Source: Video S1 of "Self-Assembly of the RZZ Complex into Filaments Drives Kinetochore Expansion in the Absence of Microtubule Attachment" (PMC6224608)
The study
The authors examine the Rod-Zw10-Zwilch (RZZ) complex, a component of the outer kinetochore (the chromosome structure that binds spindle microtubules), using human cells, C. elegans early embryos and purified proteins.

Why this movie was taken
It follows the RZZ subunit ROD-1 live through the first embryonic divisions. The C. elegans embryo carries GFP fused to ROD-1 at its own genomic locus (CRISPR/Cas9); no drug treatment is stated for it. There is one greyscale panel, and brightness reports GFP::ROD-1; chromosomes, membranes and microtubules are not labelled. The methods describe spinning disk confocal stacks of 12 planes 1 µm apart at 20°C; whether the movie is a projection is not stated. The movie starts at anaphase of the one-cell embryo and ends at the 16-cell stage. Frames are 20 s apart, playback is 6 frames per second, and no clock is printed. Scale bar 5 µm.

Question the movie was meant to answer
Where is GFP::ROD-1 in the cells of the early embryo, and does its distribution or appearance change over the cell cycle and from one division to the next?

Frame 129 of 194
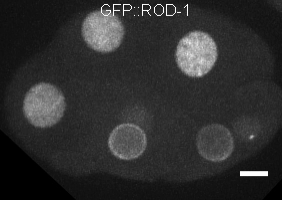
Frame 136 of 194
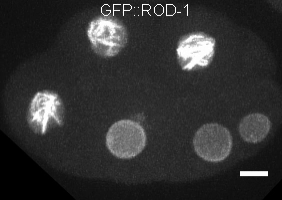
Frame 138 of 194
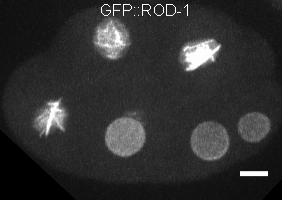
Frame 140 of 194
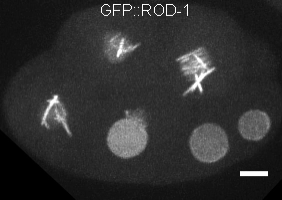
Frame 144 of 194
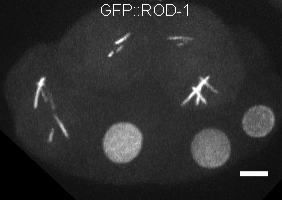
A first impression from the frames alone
ROD-1 changes from kinetochore-like lines to stiff, branching rods at the fourth cell generation. Seen: AB and P1 make kinetochore-like lines that clear completely. ABa, ABp, EMS and P2 make brighter threads that clear almost completely. The AB daughters, MS and E make straight rods up to about 7-8 µm that extend beyond the chromosome-region haze and survive its loss. MS and E switch about 6-8 min after the AB daughters, so the switch follows each cell's own generation and cycle rather than one embryo-wide clock time. Inference: ROD-1 crosses a condition for self-assembly, such as nuclear concentration or a mitotic kinase signal. The movie cannot separate these, and the GFP tag could contribute.

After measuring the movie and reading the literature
ROD-1 rods appear at the eight-cell stage
In early worm embryos a GFP-tagged kinetochore protein marks chromosomes and then clears in the first divisions, but forms stiff, lasting rods in all five eight-cell-stage cells that could be followed through division, as the authors already report and explain; one earlier cell, P2, also left a small speck.

What cannot be tested comes first: this movie has no dose change, no kinase inhibition and no depth information, so it cannot show why the rods form. My one check on cause, nuclear brightness at onset, went against a sharp threshold. EMS at 130 leaves nothing, while one AB daughter at 111, E at 121 and P2 at 114 leave rods or a speck.

The change itself is real. In the first two rounds of division GFP::ROD-1 marks thread-like structures in the nucleus and then clears. Five of six cells (AB, P1, ABa, ABp, EMS) fall to background. At the eight-cell stage, rods start in round nuclei and outlast the surrounding haze in five of five cells followed: three AB daughters, MS and E. MS and E start 6.3 and 7.3 minutes after the AB daughters. Most isolated rods are 4-6 µm; only clusters, crossings and the longest object reach 7-9 µm. Rods in one AB daughter fade over about three minutes.

In Video S2, a different embryo with labelled histone, three of three dividing cells show the bright signal over chromatin at first and mostly away from it by anaphase. One cell's fraction fluctuates. The rods are therefore not simply stretched kinetochores.

The authors report all of this and go further. They count filaments in 48/48 AB and 36/36 MS/E cells at eight cells and in none of the earlier AB or EMS cells, and abolish them by mild rod-1 RNAi. They propose a critical concentration and speculate that the GFP tag helps. The reader's nuclear-concentration guess is the published one. The kinase guess is untested for this protein; the paper's statement on CDK-1 and PLK-1 concerns a truncated form and is not shown.

What remains beyond the paper is small. P2 leaves a speck in its posterior daughter for about five minutes: peak up to 96, against a maximum of 9 at 288 cytoplasmic sites. A streak lies in the same position in one control still of Fig 4G, apparently another embryo, and is missing from the one RNAi still. P2 is not in the count table. The speck brightens after the haze has cleared, so it may be regrowth rather than a survivor. Since P2 divides later than EMS, embryo age could also explain it.

I infer that concentration is the main condition for these tagged filaments, relying on the published RNAi. The finding is sound but already published from this very movie, so its interest is low.

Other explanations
1. Kinetochore strands only: rejected, 3/3 Video S2 cells. <2%.
2. Display or gain change: rejected; outside level 18-19 throughout, and EMS reaches the same clipped brightness without residue. <2%.
3. Embryo-wide clock: the MS/E lag of 6-7 min speaks against one simultaneous switch. But P2, which divides after EMS, leaves a speck while EMS does not, which fits a gradual rise with embryo age. As sole cause about 8%; age cannot be separated from rising nuclear level here.
4. Kinase switch: untested for GFP::ROD-1. The paper says (data not shown) the truncated ROD-1 forms filaments without CDK-1, PLK-1 or ICP-1; this is indirect. About 10% as main cause.
5. GFP tag contributes: the authors speculate so. Text reports no filaments with full-length mCherry::ROD-1, but the image shown (Fig S5C) covers only one- and two-cell embryos, before filaments would be expected. Untagged ROD-1 makes filaments after nocodazole. About 70%; compatible with concentration.

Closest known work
PMC6224608 (opened): same movie, same finding and the same concentration explanation. Left as new: only the P2 speck and the overlap of single-cell nuclear levels.
PMC13104992 (opened, keyword passages only): stronger checkpoint in P1 through NPP-21; nothing on ROD-1 filaments in the passages returned; a lead only.
PMC10711656, PMC10630089, PMC12429063 (abstracts, not opened): human RZZ-Spindly corona polymer; related principle, different setting.
PMC13742075 (title of a correction, not opened): linear elements; relation not assessed.

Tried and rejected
Against or limiting my reading: nuclear level at onset does not separate rod-forming from clearing cells; the top AB daughter's rods decay; Video S2 cell B's off-chromatin fraction fluctuates; after frame 132 the spot tracker jumps to the nucleus, so its later integrated values (875-1806) are invalid.
Bleaching is unresolved: embryo mean stays 35-38 from frame 80 to 150 while cytoplasm falls 32 to 28.
Discarded as contaminated: the P1-daughter null and E peak (scale bar) and the late 'cyto control' box. The pooled Video S2 off-chromatin fraction was replaced by per-cell values. Threads in the posterior nucleus at frames 188-194 cannot be called rods or kinetochores. Nuclear depth was not measurable.

